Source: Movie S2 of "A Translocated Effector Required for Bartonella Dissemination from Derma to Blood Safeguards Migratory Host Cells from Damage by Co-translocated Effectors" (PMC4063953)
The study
Bartonella henselae uses a VirB type IV secretion system to inject a set of effector proteins (Beps) into host cells. The authors infect primary human umbilical vein endothelial cells (HUVECs) with wild-type or effector-deletion bacteria and follow the cells by microscopy.

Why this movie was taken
It shows the wild-type infection and the uninfected control, for comparison with mutant infections filmed separately. Left panel: uninfected HUVECs. Right panel: HUVECs infected with wild-type B. henselae. Red is LifeAct-mCherry, which labels F-actin in the HUVECs; green is eGFP made by the bacteria. Widefield automated microscope, 37°C; the methods give 20× magnification, imaging begun after 8 h of incubation, 10 min between images, for 72 h. The printed clock appears to be days:hours:minutes, from 02:00 (read as 2 h) to 001:23:40 (about 47.7 h); whether it counts from infection or from the start of filming is not stated. Scale bar 50 µm.

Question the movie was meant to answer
How do the shape and movement of HUVECs over time compare between uninfected cultures and cultures with wild-type bacteria?

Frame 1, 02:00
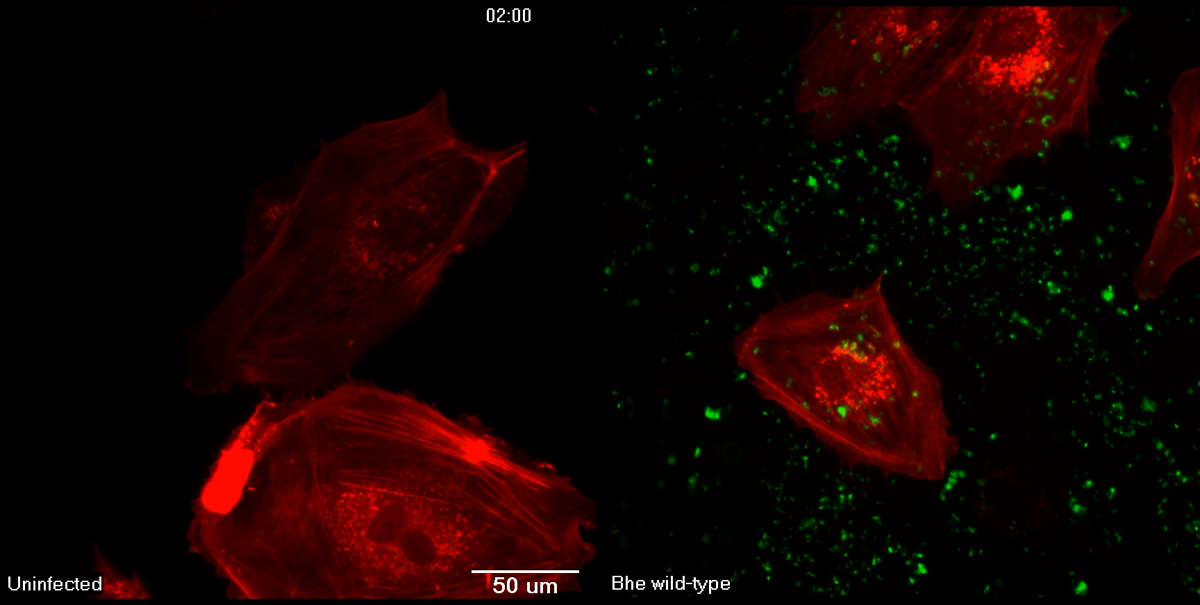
Human endothelial cells normally line vessels as a flat sheet. Each one holds its shape by balancing contractile actin bundles, anchored at adhesions, against protrusion at its edges; to migrate, it extends a front and must then release and retract its rear. Wild-type B. henselae can intervene in this machinery: its VirB system injects Beps, several of which are known from other work to alter host actin and bacterial uptake. The movie asks what this does to cell shape and movement over about two days.

At this point the brightly labelled cells are few in both cultures, and most are spread and adherent. The cultures are not as empty as they look: beyond the isolated infected cell, a faint ring of perinuclear puncta around a dark nucleus reveals an HUVEC that makes very little LifeAct. In the uninfected panel, LifeAct reports long stress fibres converging on a dense actin focus near the edge of the lower cell, with short spiky protrusions along its margin. The intensely bright, compact body beside it is probably a contracted cell or retracted cell part, and a small cell is just entering the field nearby. The infected cells still have broad bodies, edge bundles and pointed corners, without obvious collapse. Bacteria lie singly and in clumps over the cells and between them; widefield imaging cannot tell attached from internalised bacteria. Perinuclear puncta occur in both cultures, so they are not infection-specific, and are probably vesicles holding the reporter.

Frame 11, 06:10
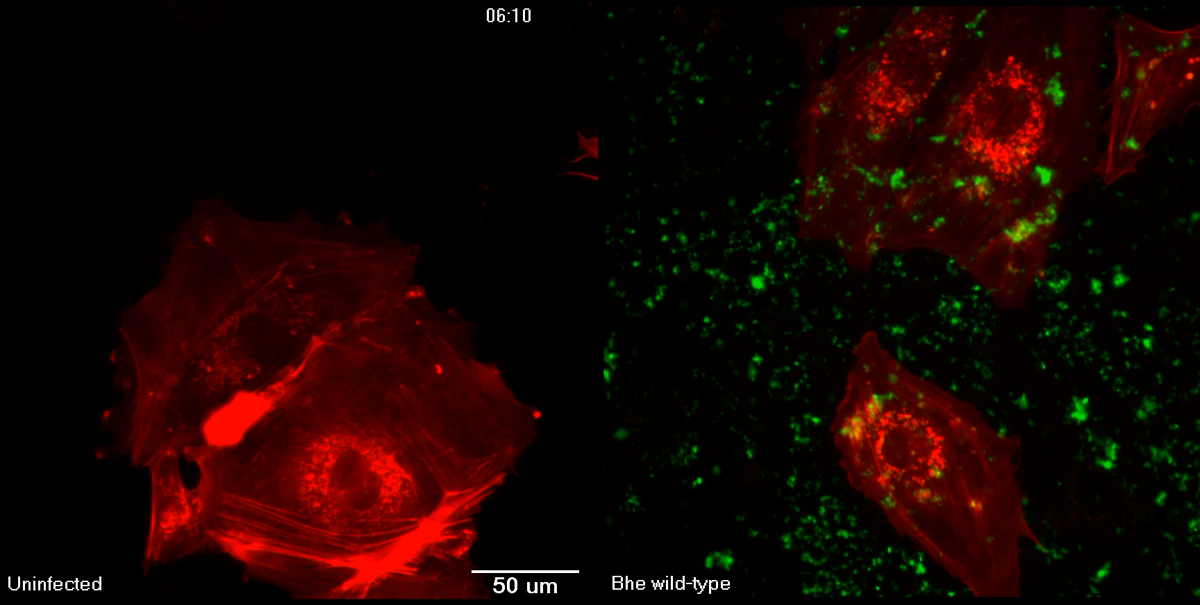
Both cultures are still moving and remodelling normally, so wild-type infection has not yet stopped HUVECs from migrating. In the control, the upper cell advances onto its neighbour and by about 05:00 they share a long border, probably the start of an endothelial junction, though no junction marker shows this. A small cell also crawls in and attaches to the corner where the two meet. The lower, central cell then spreads a broad lamella while its stress fibres shift from the upper edge to a thick bundle along the opposite margin. That suggests that tension is being redistributed as new contacts and adhesions form. The compact bright body travels with the shared border, so it is probably a small contracted cell carried by its neighbours.

Over these four hours the isolated infected nucleus moves about 40 µm, as far as the central control nuclei (about 35 µm), and the dim infected cell beyond it moves a similar distance. The isolated cell draws out a pointed tail at 05:20 and largely retracts it by 06:10, so its rear can still release. Bacterial clumps grow over infected cells, some beside the nucleus. In other work, HUVECs sweep bound Bartonella rearward into aggregates; that may be happening here, but uptake is unproven.

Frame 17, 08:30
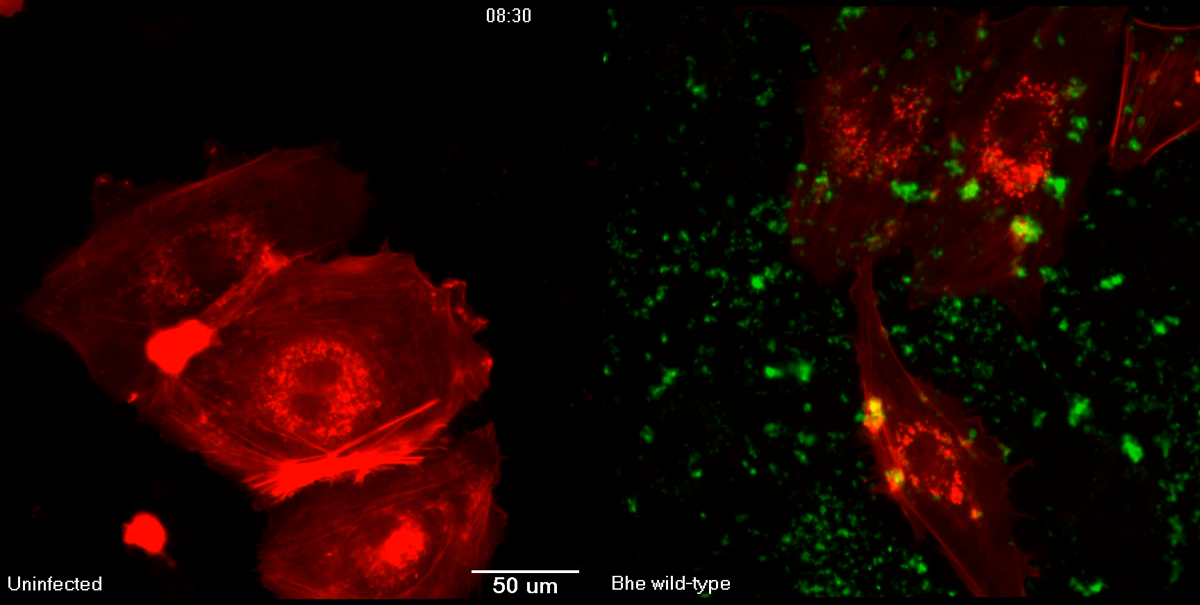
The infected cells are probably gathering their bacteria by moving them over the cell surface: scattered clumps on the upper cells coalesce into fewer, larger ones. Clumps also grow beside the nucleus of the dim cell, so at least some clumps that seem to lie on bare substrate are carried by a poorly labelled HUVEC, while bacteria elsewhere stay dispersed. On the isolated cell, two compact aggregates now sit beside the nucleus and coincide with LifeAct signal. Actin may be assembling around them, as in the invasomes known from other work, but widefield overlap cannot prove it. This cell also extends a narrow process, fastest between 06:50 and 07:20, which reaches its neighbours' edge and persists as the body narrows. It may be a stable contact or a rear beginning to resist release.

The control cells migrate together by about 40–50 µm, but their shared border partly opens near 06:50, leaving fine strands, so any junction is still labile. The small cell at their corner collapses between 06:30 and 06:50: it rounds into a compact, bright body about 20 µm across, held by one thin strand that is gone by 07:20, so its contacts have let go. The central cell, apparently binucleate, gathers its stress fibres into a short, dense bundle facing a newly arrived third cell.

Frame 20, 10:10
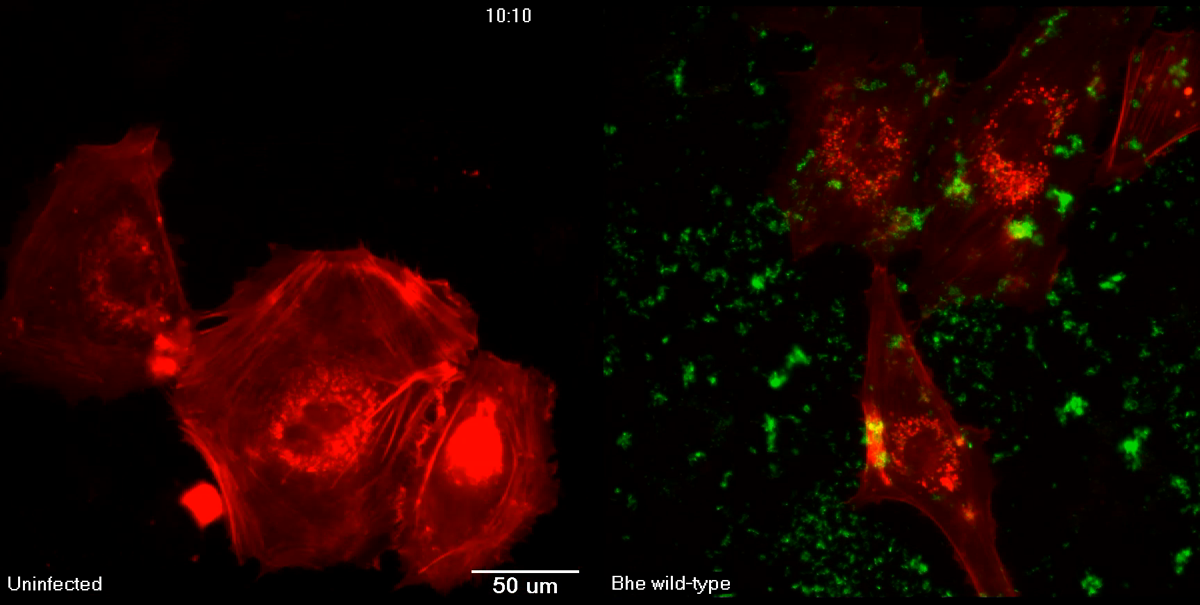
The control cells are releasing old attachments and building new ones. The upper cell draws in its margin by 09:20, when its neighbour's facing edge is marked by a straight, tense-looking actin cable. By 10:10 the upper cell has moved about 40 µm, leaving only fine tethers. The central cell's dense bundle first narrows to a focus at the third cell, then disperses into thinner fibres running to that contact, while lamella spreads where the bundle had been. Tension is probably shifting from a contractile edge to the new, jagged cell–cell border. The bright body at the old border shrinks and splits, so it may be a cell fragment rather than the small cell suggested earlier.

The infected cells barely travel, their nuclei shifting roughly 10 µm or less, though a short pause is not yet an infection effect. On the isolated cell, the two LifeAct-associated aggregates draw together along one edge, consistent with continuing actin-driven gathering. Its process still contacts the neighbours and broadens at its base, which favours a stable contact over a stuck rear.

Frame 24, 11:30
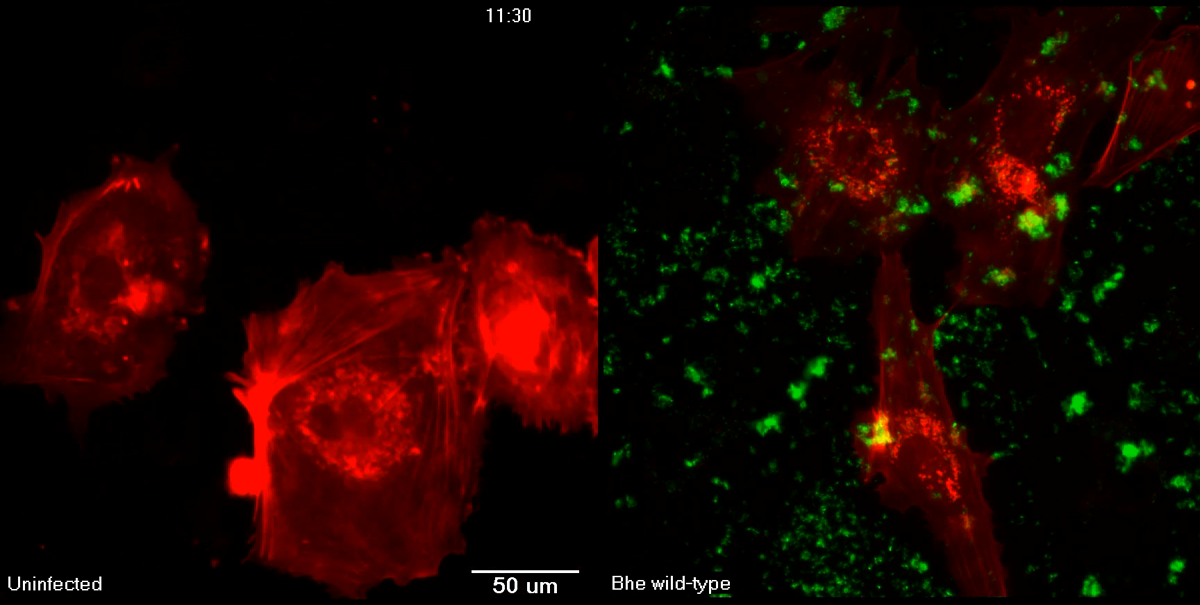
The control cells are completing a cycle of adhesion and rear release. The upper cell's last tethers part by about 11:10, and the central cell's freed flank draws in roughly 30 µm. That flank builds a thick actin bundle by 10:50, which condenses by 11:30 into a focus with fibres fanning across the cell, probably anchored by strong adhesions. At the other border, fibres that pointed into the contact give way to bundles parallel to it, so tension is again reoriented. The third cell drifts slowly while its rear sharpens into a tense tail, then lets go between 11:10 and 11:30: its body jumps almost 40 µm toward a newly arrived neighbour, and most of the shared border is lost.

The infected cells' nuclei again barely shift. The isolated cell's two aggregates merge into one compact, LifeAct-associated mass, extending the gathering seen earlier, and its process widens without detaching. Gaps opening between the upper cells show that their edges still remodel.

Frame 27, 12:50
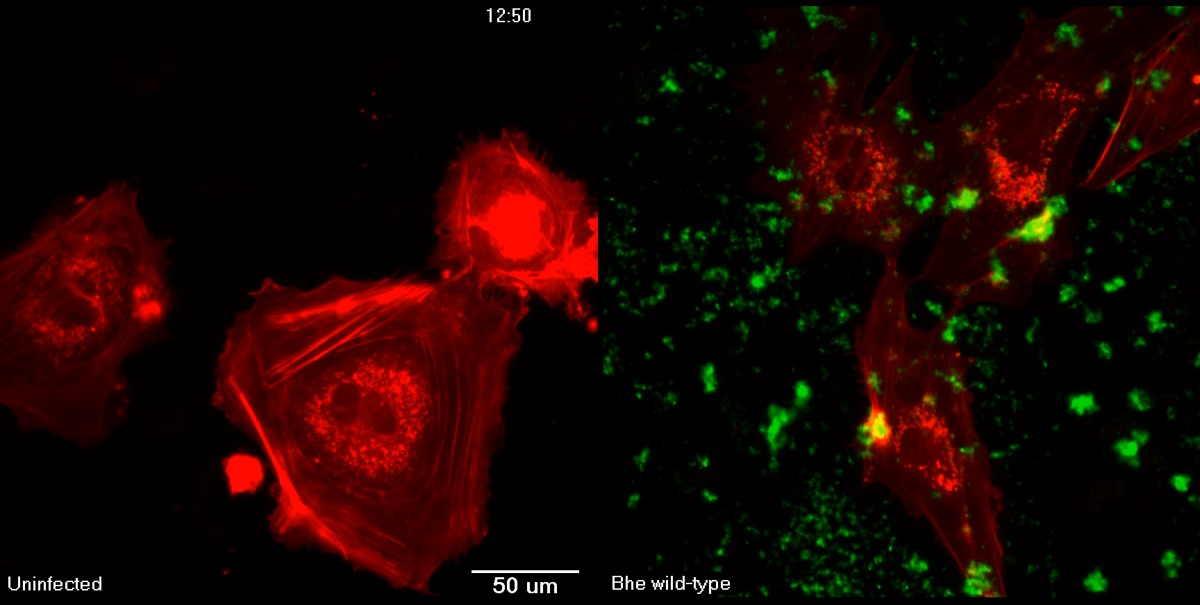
The control cells keep trading contacts for free edge. The third cell shifts about 45 µm along its neighbour, mostly by 12:20, and gathers into a thick body ringed by actin arcs and a spiky margin. Its contact shrinks from a long border to one corner, crossed at 12:20 by taut fibres, and the central cell spreads lamella into the vacated space. The central cell's dense actin focus splits: one set of fibres now runs toward the remaining contact and another lines the opposite flank, so tension is probably shared across several adhesions. That flank pulls away from a second bright body, the small cell that rounded up at 06:50, which stays put. It seems not to be firmly held by its neighbour, whereas the smaller bright bodies from the old border have left with the upper cell.

The infected nuclei still barely move, but the cells are not inert: the isolated cell broadens and probably gains a second contact, leaving a rounded gap between the cells. On an upper cell, clumps beside the nucleus merge into a LifeAct-associated aggregate joined by an actin fibre. Actin-linked gathering is therefore not unique to the isolated cell, although uptake remains unproven.

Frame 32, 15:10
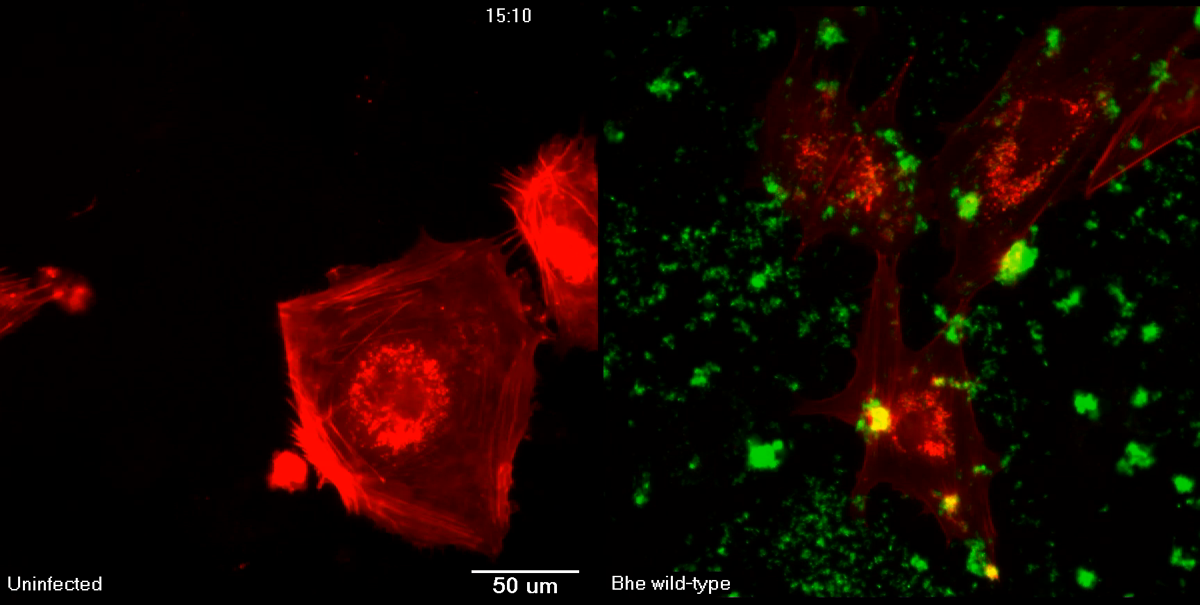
The control cells are still migrating by moving tension from one edge to another. The upper cell retracts to a narrow tail as it leaves the field, carrying the small bright bodies at its tip. The third cell pulls away but stays linked by tethers, then by taut fibres across a gap. The central cell follows: its upper-edge bundle condenses, then thins by 15:10 as actin thickens along the opposite flank, which retracts about 20 µm after 14:40, probably under contraction. The rounded small cell is towed by nearly 20 µm with this flank after 14:00, so some attachment persists although it stayed put while the flank pulled away earlier.

The infected nuclei move only about 10 µm, while gaps widen between the upper cells and the isolated cell sends out a pointed process near its aggregate. Clumps in its tail acquire overlapping LifeAct signal, and the upper cell's aggregate rounds up and shifts away from the nucleus. Clumps also compact beyond the labelled cells, where some are carried by a dim HUVEC, although bacterial self-aggregation may contribute to the gathering.

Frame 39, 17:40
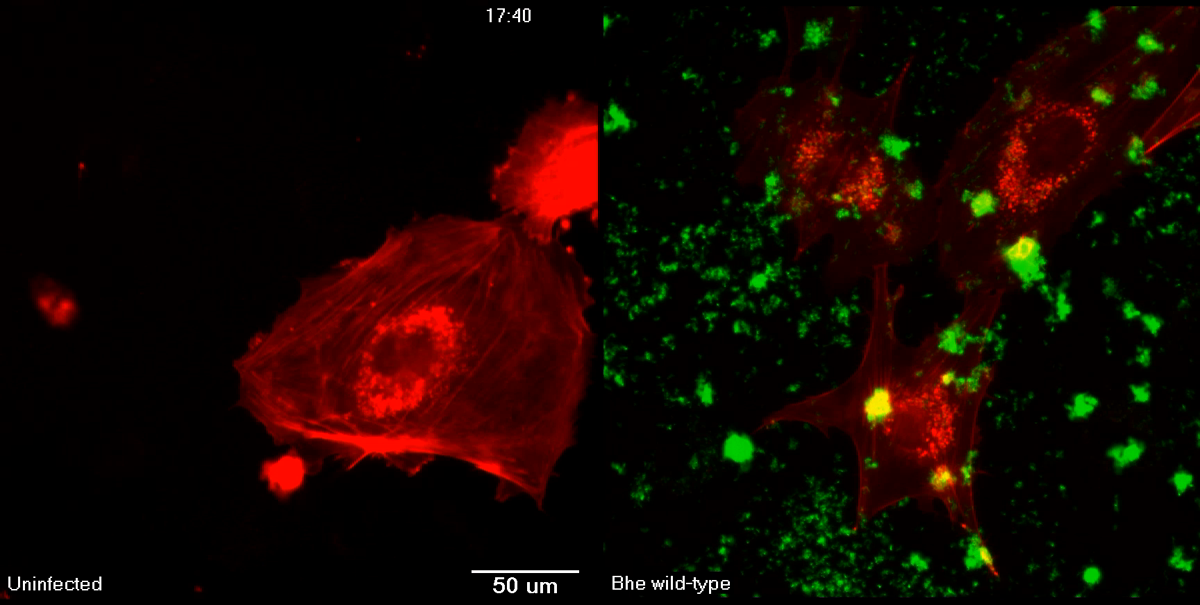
The control's central cell turns a contractile flank into a spreading front. A small protrusion appears beyond its dense bundle by 15:30 and by 16:10 has grown into a lamella crossed by fibres, probably anchored by new adhesions. The opposite side also spreads. By 17:20 fibres converge on the re-formed corner contact with the third cell, while the lower edge bows inward along a thick bundle as the nuclei shift about 20 µm toward that contact; tension is probably now shared between contact and edge. The upper cell's tail has gone by 15:30, and the small bright bodies it had carried at its tip stay behind, so it has shed them.

The infected nuclei still barely move. The isolated cell lengthens its pointed process by roughly 15 µm and becomes more star-shaped. Yet its neighbour at the field edge withdraws its tense corner about 30 µm, mostly after 17:20, so infected cultures still show release. The upper aggregate gains a LifeAct-rich, ring-like part by 17:00, consistent with actin assembling around bacteria, though not proof of uptake.

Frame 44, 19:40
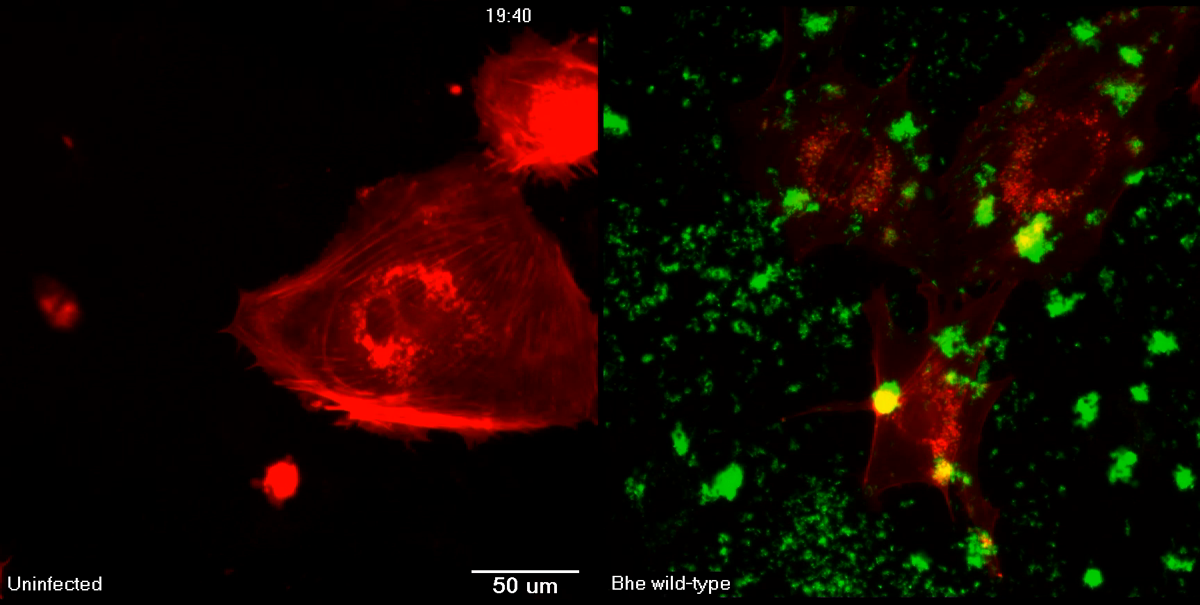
The control's central cell breaks and rebuilds its corner contact within about an hour. The third cell recoils, leaving an actin-rich tether at 18:00 and a gap by 18:30, then spreads back and touches again by 18:50. Fibres reconverge on this site, so the adhesion is probably bearing load again. Meanwhile the lower corner retracts about 30 µm, the bowed edge straightens along a thicker bundle, consistent with contraction after adhesion release, and the nuclei shift about 20 µm toward the contact. The rounded small cell stays behind as this edge withdraws, so it now seems detached. Two distinct nuclear shadows strengthen the binucleate reading.

The infected nuclei again shift little, but the cells still release attachments. The isolated cell thins its pointed process, draws in a lower corner and shortens one upper arm, probably losing that contact, so not all its contacts are stable. Its long lower tail is an exception: the tip has held one spot since about 15:10 while the tail thins. A side spike extends by 18:30, then shortens. The upper cell's LifeAct-associated aggregate moves roughly 10 µm toward the nucleus, consistent with inward transport over or into the cell.

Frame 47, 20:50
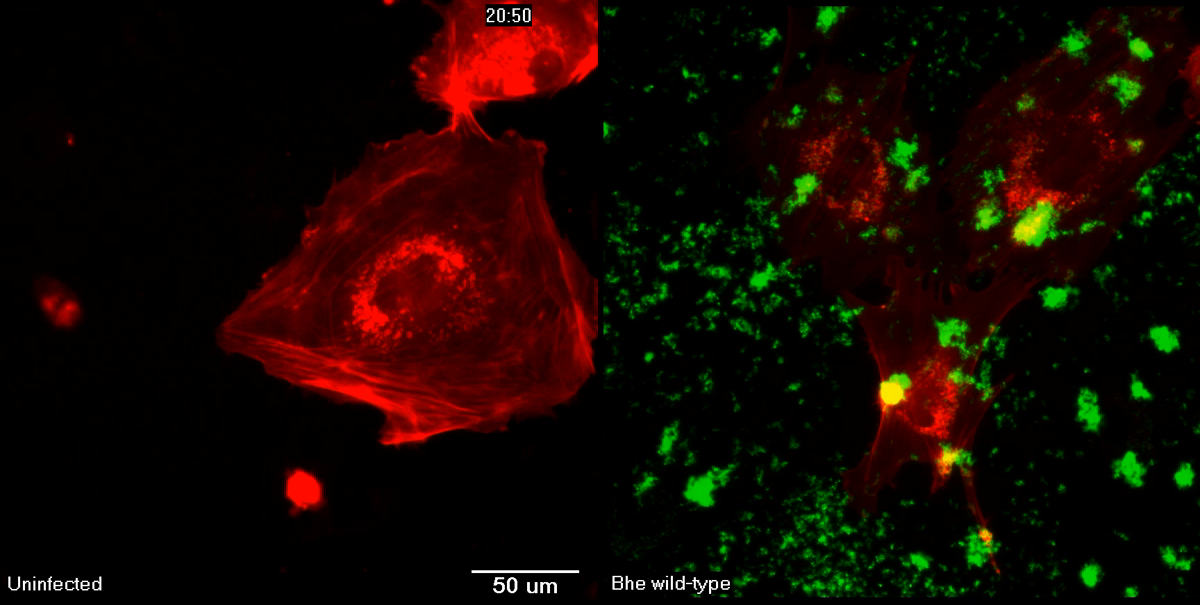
The control's central cell swaps a single loaded corner for tension along its whole outline. At the corner contact, the third cell's actin condenses into a focus by 20:10. By 20:50 the cell has drawn back and flattened enough to expose its nuclear shadow, but still holds on through a taut tether that splays onto the central cell's edge. The central cell advances its upper margin about 15 µm, while its radial fibres give way to bundles along the upper and right flanks. Its thick lower bundle splays as a lamella spreads past it, probably because contraction there relaxes.

The infected nuclei still shift under about 10 µm, yet the cells remodel their edges. The isolated cell fully retracts its roughly 45 µm side process by 20:30, so that was a releasable protrusion. It then spreads a lower corner and broadens against its neighbours, leaving rounded gaps, so the upper contact I thought lost has probably re-formed. The LifeAct-associated aggregates persist, and the upper cell's now lies against the perinuclear puncta.

